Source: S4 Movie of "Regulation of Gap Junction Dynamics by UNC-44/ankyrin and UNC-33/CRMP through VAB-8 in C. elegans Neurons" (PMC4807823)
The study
The authors use the PLM touch-sensing neurons of living C. elegans to study how gap junctions are regulated. A PLM neuron has a cell body in the tail and a long axon running forward; along the axon it forms gap junctions at two regions, zone 1 and zone 2. UNC-9 is an innexin, a gap junction channel protein.

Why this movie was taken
It is the control recording, for comparison with mutant animals. GFP-tagged UNC-9 is expressed in PLM (probably the Pmec-4::GFP::unc-9 marker strain; the caption does not name it). The analysis was made at gap junction zone 1 in 1-day adults immobilised with levamisole on agar pads, with a 60x objective. There is one panel, in grey scale that appears inverted, so darker means more GFP. The methods give 8 frames per second and roughly 30-40 s per movie; no clock or scale bar is visible in the two frames supplied. Red, green and blue arrowheads were added by the authors; their meaning is not explained.

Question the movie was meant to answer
How does GFP::UNC-9 behave over time in and around gap junction zone 1 in a control animal?

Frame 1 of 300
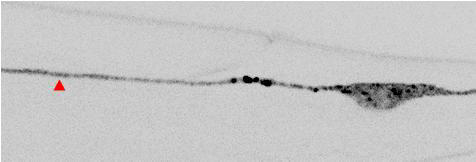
The PLM neuron has to move UNC-9 from its cell body, where the protein is made, to the sites where its axon couples electrically to partner cells. As is known for gap junctions generally, innexin subunits assemble into hemichannels, travel in vesicles and dock with channels in the apposed membrane. Docked channels cluster into plaques, which are renewed by delivery and removal; in axons, long-range vesicle transport typically runs on microtubules.

Here the soma holds diffuse GFP::UNC-9 and many discrete puncta, probably Golgi-related compartments, transport vesicles or endosomes, which the marker alone cannot separate. A thin process continues tailward, while the axon runs forward. A short way along it sits a tight row of intense clusters, most likely the zone 1 plaques. A smaller punctum between them and the soma could be cargo in transit or a minor plaque. The axon ahead carries weaker, fairly even signal, with no distinct particle at the authors' arrowhead, which may mark a place to watch.

UNC-9 is thus already concentrated at zone 1 in this adult. One frame cannot tell stable plaques from moving cargo; the recording tests whether clusters stay put and whether particles leave, arrive or pass by over tens of seconds.

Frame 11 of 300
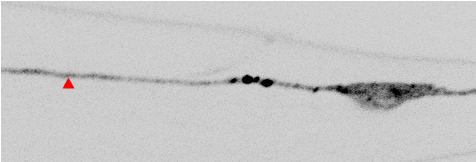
A small amount of UNC-9 is moving in the axon ahead of zone 1, while the zone 1 clusters stay put. A faint speck above the authors' arrowhead shifts retrograde by about 0.07 soma lengths in the first 0.8 s, then gives back roughly half of that, so the arrowhead follows a real particle rather than marking a fixed place, as I first suggested. A short advance with a partial reversal fits a vesicle pulled by opposing motors, or one that slips when a motor lets go; diffusion over so short a time is not excluded.

UNC-9 also moves inside the soma. A punctum near a fixed, rounder one stretches and its leading part advances toward the axon-soma junction by about 0.06 soma lengths in a second, while its neighbour does not move. It is probably a vesicle or tubule heading for the axon, though its identity is not shown.

The clusters keep their number, order and spacing, as does the punctum nearer the soma, as expected of anchored plaques. The fuller outlines at the very end fit a focus shift.

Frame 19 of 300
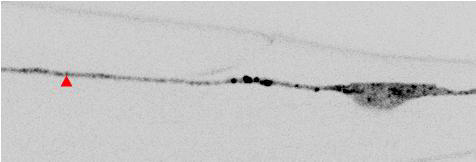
The UNC-9 particle that the authors are tracking ahead of zone 1 is now stalled. Over this second its speck shifts by no more than a few hundredths of the soma's length, and the arrowhead disappears only when the image is most blurred. The particle may be a vesicle tethered to the cytoskeleton or held between opposing motors, but one second cannot separate these.

In the soma, the UNC-9 punctum that had set off toward the axon keeps going and joins the dense group at the axon-soma junction, leaving its former place near the fixed punctum clear. It has covered about a tenth of the soma's length in roughly two seconds, too directed for focus change alone, so it is probably cargo carried toward the axon; whether it enters the axon cannot be seen in the crowd.

The zone 1 clusters keep their order and spacing, as anchored plaques should, and their tighter outlines reflect restored focus. A small punctum between zone 1 and the soma becomes distinct at a spot where it was already faintly present, and stays still. It could be a paused vesicle or a very small plaque.

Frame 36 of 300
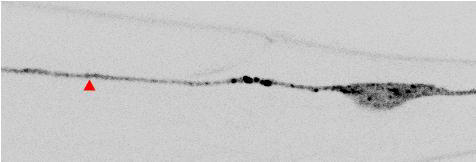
The particle the authors are tracking ahead of zone 1 leaves its stall and runs retrograde, toward zone 1 and the soma. The speck holds still for about a second, then advances steadily by nearly a fifth of the soma's length in about 1.4 s, and it can be followed through the brighter stretch of axon as an unbroken track at constant speed. A pause followed by one-way, even movement fits a vesicle re-engaged by a microtubule motor, probably dynein, better than diffusion.

Traffic in this axon is not all one way. A fainter speck that the authors do not mark, between the runner and zone 1, creeps anterograde by about a tenth of the soma's length in the same time, probably on a kinesin.

The zone 1 clusters keep their positions, as anchored plaques should. The small punctum between zone 1 and the soma, which had been still, now edges toward zone 1 by about 0.05 soma lengths while its larger neighbour barely moves. It is therefore more likely mobile cargo than a plaque.

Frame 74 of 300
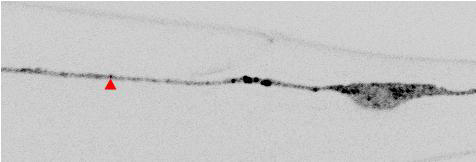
The tracked UNC-9 particle runs retrograde a little further toward zone 1, then stalls again. Its advance, nearly a quarter of the soma's length, is over in the first 1.8 s. For the remaining three seconds it holds one position as a clear speck. This supports a real particle making stop-and-go runs, probably a vesicle whose motors disengage, oppose each other or meet a tether; the images cannot tell which. It remains well short of zone 1, so no delivery there is shown.

The fainter unmarked speck between it and zone 1 keeps creeping anterograde by almost a fifth of the soma's length, slower than the runner, so UNC-9 moves both ways in the same axon.

The small punctum between zone 1 and the soma edges further toward zone 1 for about two seconds and then is no longer distinct, while its larger neighbour stays. It may have moved into the plaques, but it could equally have dimmed or left focus. The zone 1 clusters keep their order and spacing, consistent with stable plaques beside sparse, intermittently moving cargo.

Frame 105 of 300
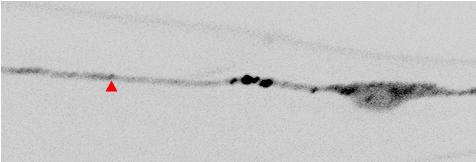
The tracked UNC-9 particle stays essentially stalled ahead of zone 1 for these four seconds, but it is not rigidly fixed. The speck creeps a few hundredths of the soma's length toward zone 1 in the first second or so, then slips back to about where it began, while the plaques do not shift. A small reversal like this fits a vesicle on a slack tether or pulled by opposing motors; confined diffusion would look much the same.

Other UNC-9 is on the move. A faint speck nearer zone 1, long motionless, leaves its place and advances anterograde by over a tenth of the soma's length, probably on a kinesin. In the process behind the soma, a clear punctum comes into view from the tail side and travels about a tenth of the soma's length toward the soma, with another following at the edge of view. Transport therefore runs in both neurites.

The zone 1 clusters keep their order and spacing through the sharp frames; their swelling and apparent joining at the very end is defocus. Between zone 1 and the soma, the signal flickers too much to follow a track.

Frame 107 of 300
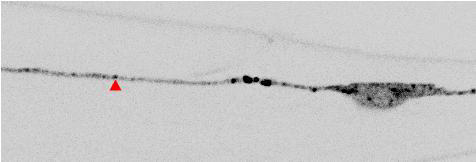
The tracked UNC-9 particle steps retrograde again, toward zone 1. Over about a quarter of a second the speck and the authors' arrowhead shift together by about four hundredths of the soma's length, in two similar steps, while the plaques move far less, so this is not whole-animal drift. A motor, probably dynein, may have re-engaged, but the step is little larger than the earlier creep that reversed, so a new run is not yet established.

Sharper focus accounts for most other changes. The zone 1 row resolves again into separate clusters with the same order and spacing, so UNC-9 has neither split nor left. A small punctum also becomes distinct between zone 1 and the larger punctum near the soma; it could be the earlier one back in focus or another of several faint dots there. Ahead of zone 1, the axon's even-looking signal partly resolves into faint specks, perhaps further vesicles.

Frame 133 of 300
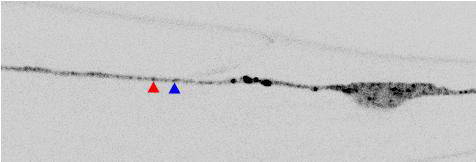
The tracked UNC-9 particle is now in a sustained retrograde run, which settles the doubt I left about its last small step. Over roughly three seconds it advances by over a third of the soma's length, covering about a third of the remaining distance to zone 1. It moves fastest at first, nearly pauses midway, then resumes in the same direction. Such persistent movement is hard to explain by diffusion; it fits a vesicle carried along microtubules, probably by dynein, which loses and regains its grip. On the way it passes the place where the fainter anterograde speck had come to rest.

The authors now mark a second particle, between the runner and zone 1. It is the speck that had just come anterograde from nearer zone 1, and it now holds still, so it is probably a paused UNC-9 vesicle. The runner closes on it without reaching it.

Behind the soma, the first incoming punctum pauses in the tail-side process while the one behind it moves soma-ward and closes the distance.

The zone 1 clusters keep their order and spacing, so no delivery or removal there is visible.

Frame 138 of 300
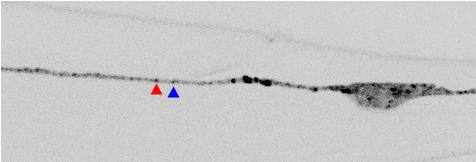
The tracked UNC-9 particle is finishing its retrograde run slowly, or starting to pause again. In about 0.6 s the speck gains only about two hundredths of the soma's length toward zone 1, nearly all in the second half, while the plaques do not shift. That is about a third of the average speed of the preceding run and no bigger than the earlier creep that reversed, so the motor may be gripping only intermittently.

The second marked speck stays in place; its arrowhead drifts slightly toward the runner, but the speck does not. The gap between the two shrinks by about a seventh, through the runner's movement, and they remain separate.

The zone 1 clusters hold their order and spacing. Faint dots in the axon between zone 1 and the soma, and a small punctum near the soma's edge, become distinct as focus sharpens, so they cannot be counted as newly released or arriving UNC-9 cargo.

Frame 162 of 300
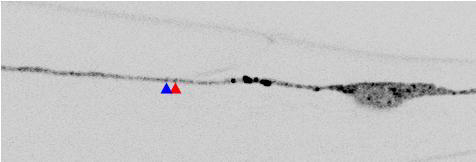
Two UNC-9 particles move in opposite directions along the same stretch of axon and pass each other. The runner pauses for about half a second, then advances retrograde by nearly a fifth of the soma's length, still short of zone 1. The second particle leaves its stall and moves anterograde by about two-fifths as much, with a brief stop where the two meet. Their specks merge for about a second into one spot roughly as dark as both together, and then a fast track and a slow track leave it on opposite sides, at about the speeds with which they arrived. Matching speeds make passing more likely than rebounding, and show that neither captures or blocks the other; probably dynein carries one and a kinesin the other, perhaps on separate microtubules.

In the process behind the soma, the two incoming puncta step further toward the soma and then hold.

The zone 1 clusters stay fixed, with no visible exchange. The larger punctum near the soma edges slightly somaward, so it may be less firmly anchored than I thought.

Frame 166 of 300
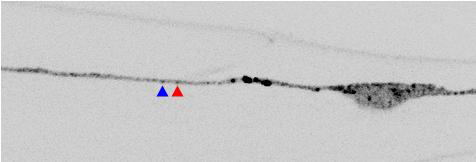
The two UNC-9 particles are separating after their encounter, which supports the view that they passed without fusing. Over half a second each moves by nearly three hundredths of the soma's length, the second anterograde and the runner retrograde, without either pausing. The gap between them widens by more than half while the zone 1 clusters stay in place, so this is not drift of the animal. Specks are now separately visible above the two arrowheads.

The second particle's stall was therefore brief, probably a motor pause rather than firm tethering. Opposite movements in one thin axon fit separate kinesin- and dynein-driven cargoes, but since the specks had merged, both rebounding after contact is not strictly excluded.

Zone 1 shows no exchange. At the axon-soma junction a UNC-9 punctum begins to edge out of the dense group into the soma. Elsewhere one soma punctum fades while its neighbour stays dark; it may have moved in depth, but slight defocus could explain it.

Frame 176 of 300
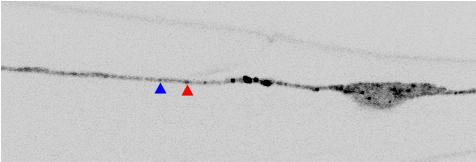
The two UNC-9 particles keep moving apart, so the case that they passed each other is stronger. Over about 1.25 s the runner advances steadily retrograde by about a tenth of the soma's length, covering about a sixth of its remaining distance to zone 1. The other particle edges anterograde by only about two hundredths, mostly early, then stalls. Probably dynein is engaged on the runner, while the second particle's motor has slipped or its cargo has caught on a tether.

A UNC-9 punctum also leaves the dense group where the axon joins the soma and travels into the soma by nearly as far as the runner moved. A neighbouring soma punctum stays fixed, so neither focus nor drift explains this. It is probably a vesicle or endosome on a microtubule, perhaps returning from the axon, though its origin was not seen.

The zone 1 clusters keep their order and spacing, with no visible exchange; the runner has not reached them.

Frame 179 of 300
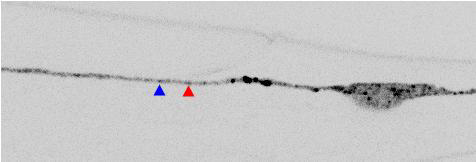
UNC-9 traffic continues inside the soma, where the punctum that left the axon-soma junction keeps moving deeper. In under half a second it covers about three hundredths of the soma's length, at roughly the same average speed as before, and cuts its lengthwise distance to a fixed neighbouring punctum by about two-fifths. Continued one-way movement past a fixed neighbour strengthens the case for a vesicle or endosome on a cytoskeletal track, probably driven by a microtubule motor rather than diffusing. Its cargo could be UNC-9 bound for recycling or degradation, but the marker cannot show that.

In the axon, the runner keeps up its retrograde run at close to its previous pace, gaining between two and three hundredths of the soma's length, so dynein probably remains engaged. The second particle shifts by less than a hundredth and remains essentially stalled.

The zone 1 clusters hold their places, with no visible exchange.

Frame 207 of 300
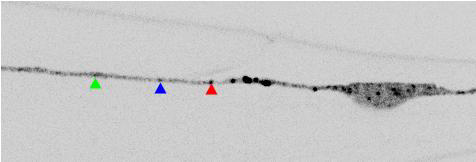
The tracked UNC-9 particle makes its closest approach to zone 1 so far, still by stop-and-go retrograde transport. Over about 3.5 s it advances by roughly a fifth of the soma's length, halving its distance to the nearest cluster. It runs, nearly halts midway, runs again, then stops just ahead of zone 1, at a spot where a faint speck has sat all along; the two overlap as one darker speck. It may have met a tether there, and could join the plaques, pass them or stay.

The second particle stays paused. A third, farther forward and almost motionless until now, starts to move retrograde and gains about 0.15 soma lengths in the last 1.6 s; its speck forms a clear track, and the authors begin to mark it.

In the soma, the moving punctum passes its fixed neighbour, travels over a tenth of the soma's length, then stops for over a second. Probably its motor disengaged or it reached a tether or compartment. Behind the soma, the leading punctum reverses tailward by about 0.07 soma lengths and meets the other.

The zone 1 clusters remain in place, with no visible exchange.

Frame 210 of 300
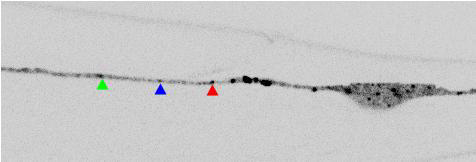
The third UNC-9 particle, the most forward of those the authors mark, keeps running retrograde toward zone 1. In just under 0.4 s it covers about 0.05 soma lengths, somewhat faster than over the preceding second, and its speck can be followed along the axon. This fits a second retrograde cargo, probably a vesicle on dynein, so the runner is not a lone case.

The runner's shift of about a hundredth of the soma's length is within jitter. It remains essentially stalled just short of zone 1 and separate from the nearest cluster, so neither joining nor passing is shown. The second particle stays paused, and the third is closing on it from ahead.

The zone 1 clusters and main soma puncta hold their places, with no visible exchange.

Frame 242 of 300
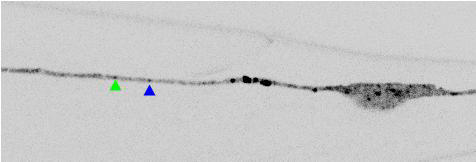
The tracked UNC-9 particle finally reaches zone 1 and passes its most forward cluster. In about 2.4 s it runs retrograde by over a quarter of the soma's length and appears as a dark speck in the gap before the next, larger cluster. It touches that cluster's front edge and within a quarter of a second can no longer be told from it; no speck clearly emerges on the soma side. The first cluster therefore neither captured nor blocked it. It may have docked with the large plaque, stopped beside it or be crossing it unseen: the outline does not change, and the clusters' centres are saturated, so added UNC-9 there would not show.

The third particle makes most of its retrograde advance in the first 0.6 s, then nearly stalls, while the second resumes a slow anterograde crawl, narrowing their gap by about two-fifths.

A second UNC-9 punctum leaves the axon-soma junction, crosses over a quarter of the soma and merges optically with a nearly fixed punctum. This repeats the earlier inward movement, but overlap alone cannot prove fusion. Behind the soma, the paired puncta drift back soma-ward together.

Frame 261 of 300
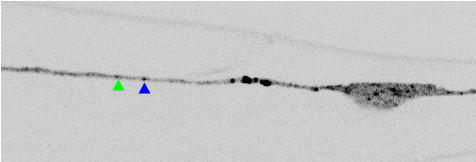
UNC-9 begins to protrude from the large zone 1 cluster that the runner reached. Near the middle of this interval the cluster's lower front edge steps forward by just over a hundredth of the soma's length and stays there, while the neighbouring cluster's edges do not move, so neither focus nor drift explains it. The runner may be re-emerging or lodged at the plaque edge, or plaque material may be bulging out; the image cannot tell which. Nothing clearly emerges on the soma side.

Ahead of zone 1, the second particle crawls anterograde by about a twentieth of the soma's length, nearly all in the first 1.6 s, and the third shifts retrograde by less than half as much, so their gap narrows by about a fifth.

In the process behind the soma, the paired UNC-9 puncta part: one moves soma-ward by about 0.07 soma lengths and the other tailward by about as much. Opposite departures from one spot fit separate cargoes with opposing motors. Within the soma, the optically merged puncta stretch and begin to separate, so they probably had not fused.

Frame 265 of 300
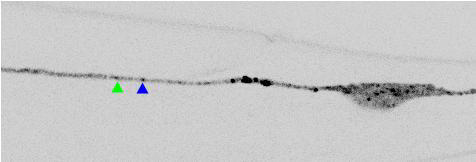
The second UNC-9 particle edges anterograde, away from zone 1 and toward the third particle. It stays put for the first quarter of a second, then its speck shifts by about a hundredth of the soma's length, while the zone 1 clusters hold still. The direction matches its earlier crawl, so a kinesin that grips only briefly is the likeliest cause, though a step this small could also be recoil on a tether.

The third particle shows no retrograde movement, so its dynein-like run remains stalled. The gap between the two closes only slightly, and they remain distinct.

The protrusion at the front of the large zone 1 cluster persists without growing further, so it is not a one-frame flicker, and the lost runner does not reappear on the soma side. In the soma, the two puncta that had overlapped are now seen as separate spots, so their meeting did not end in fusion. Behind the soma, both puncta pause after parting.

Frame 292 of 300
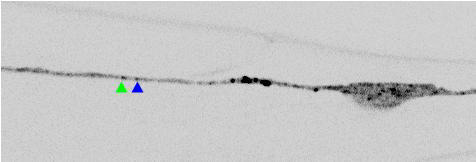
The two UNC-9 particles ahead of zone 1 keep approaching each other, but move at different times. The second edges anterograde slowly at first, then faster, gaining about 0.06 soma lengths in 2.5 s before it halts. The third creeps little until the second has stopped, then resumes its retrograde movement, with most of its gain of about 0.07 in the last second. Their gap halves, yet their specks stay separate and the first zone 1 cluster does not move. Independent starts and stops argue against shared axon drift and fit separate cargoes, probably pulled intermittently by kinesin and dynein. They have not met, so a second crossing is not shown.

The protrusion at the front of the large zone 1 cluster reaches slightly farther forward, still attached. It may be the lost runner or plaque material; no UNC-9 visibly leaves.

Behind the soma, one punctum resumes its run and enters the tail end of the soma, covering about a tenth of the soma's length, while the other stays in the process, shifting one way and then back. This shows UNC-9 cargo returning to the soma from the tail-side process. The isolated soma punctum holds its place.

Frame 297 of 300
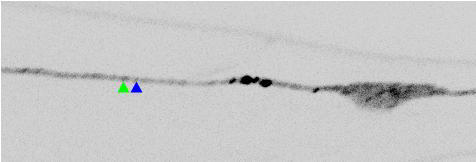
The two UNC-9 particles ahead of zone 1 stay close without meeting. In about 0.6 s the third gains roughly a hundredth of the soma's length retrograde and the second does not clearly move, so the small closing of their gap is within measuring jitter. The directions match their earlier movement, so dynein and kinesin probably still grip these cargoes intermittently, but this interval alone would not show it. Separate specks can be followed until defocus in the last frame weakens them, so neither contact nor crossing is shown.

The zone 1 clusters keep their positions and order. Their swelling and apparent joining in the last frame coincide with blurring of the soma puncta, so these are not plaque growth. The small protrusion at the front of the large cluster was there before the blur, so it is real. Over the recording, this control axon shows stable plaques alongside sparse, bidirectional, stop-and-go UNC-9 traffic, and the runner lost at zone 1 remains unaccounted for.

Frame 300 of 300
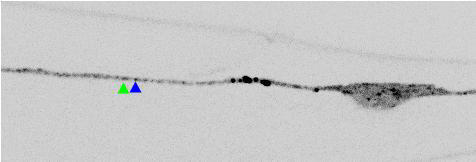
UNC-9 appears to separate from the front of the large zone 1 plaque in this last fraction of a second. The protrusion that had stood on its front edge for about six seconds moves forward by roughly a hundredth of the soma's length as focus returns, and in the final frame a gap divides it from the plaque as a distinct punctum, as dark as the runner was when it crossed the same gap. It could be the runner, held at the plaque edge and now moving anterograde, or UNC-9 pulling away from the plaque. The separation rests on one frame, so it may yet rejoin, and removal is not proven.

The second UNC-9 particle shifts anterograde by about a hundredth of the soma's length, within tracking jitter, and the third does not advance. Both remain separate specks, so the recording ends with them close but not yet met, each probably held by a weakly engaged motor or a tether.

The zone 1 plaques otherwise keep their order and spacing; their tighter outlines and the sharper soma puncta are refocus, not loss of UNC-9.

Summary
PLM makes UNC-9 in its soma and must distribute it to gap junction plaques along the axon. As known from other work, such cargo travels in vesicles on microtubules, and UNC-9 moves both ways in PLM (PMC13741927). Assuming 8 frames per second, the zone 1 clusters keep their order and spacing for all 37 s, as anchored plaques should, while sparse particles move around them.

The first particle pauses and runs retrograde repeatedly (about 3-6 s, 13-16 s and 18-25 s). At about 19 s it meets a second, slower anterograde particle and most likely passes it. At about 28 s it passes the most forward cluster and merges with the front edge of the large one behind. From about 31 s that edge protrudes forward, and in the last frame a punctum stands apart from it. A third particle runs retrograde from about 24 s and nears the second without meeting it. An unmarked faint speck creeps anterograde at about 3-9 s. One-way runs broken by stalls suggest motors, probably dynein and kinesin, that grip intermittently. In the soma, one punctum moves to the axon-soma junction in the first 2 s, and two move inward from it (about 20-31 s). Puncta in the tail-side process approach the soma, reverse, part, and one enters.

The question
The movie answers partly. In this control neuron, most UNC-9 at zone 1 sits in stable clusters (compare frames 1, 166, 242 and 300), while a small mobile pool moves both ways in discontinuous steps. Retrograde running is clearest in frames 107-133 and 162-229; the crossing near frame 154 shows bidirectional traffic.

Delivery to or removal from plaques is suggested at one spot but not proven: the first particle joins the large cluster's edge, which later bulges (compare frames 236, 260 and 300). Cluster centres are saturated, so gains in brightness would not show, and swelling as in frame 105 follows focus. In larval PLM, about half of photoconverted UNC-9 leaves transient junctions in 3 h (PMC13741927), so little plaque turnover would be expected in 37 s. One animal cannot give typical rates.

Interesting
1. Retrograde cargo from farther forward reaches zone 1, so plaques could receive UNC-9 from ahead as well as from the soma. The movements are certain; no direction clearly prevails, since two particles move retrograde and two anterograde. Kymographs from many animals, and photoconverting UNC-9 ahead of zone 1, would test it.

2. The first particle merges with the large plaque's front edge, a bulge appears there about 2.5 s later, and a punctum separates in frame 300. The bulge is fairly certain; that it is the same particle is a guess, and separation rests on one frame. Longer, unsaturated imaging with incoming particles in a second colour could separate capture, tethering and budding.

3. UNC-9 moves in and out of the crowded axon-soma junction and in the tail-side process, and two soma puncta that overlap later part, so they did not fuse. Movement is certain; endosomal identity and axonal origin are guesses. RAB-5, RAB-7 or lysosomal markers, photoconversion of axonal UNC-9, and dynein mutants would test this.

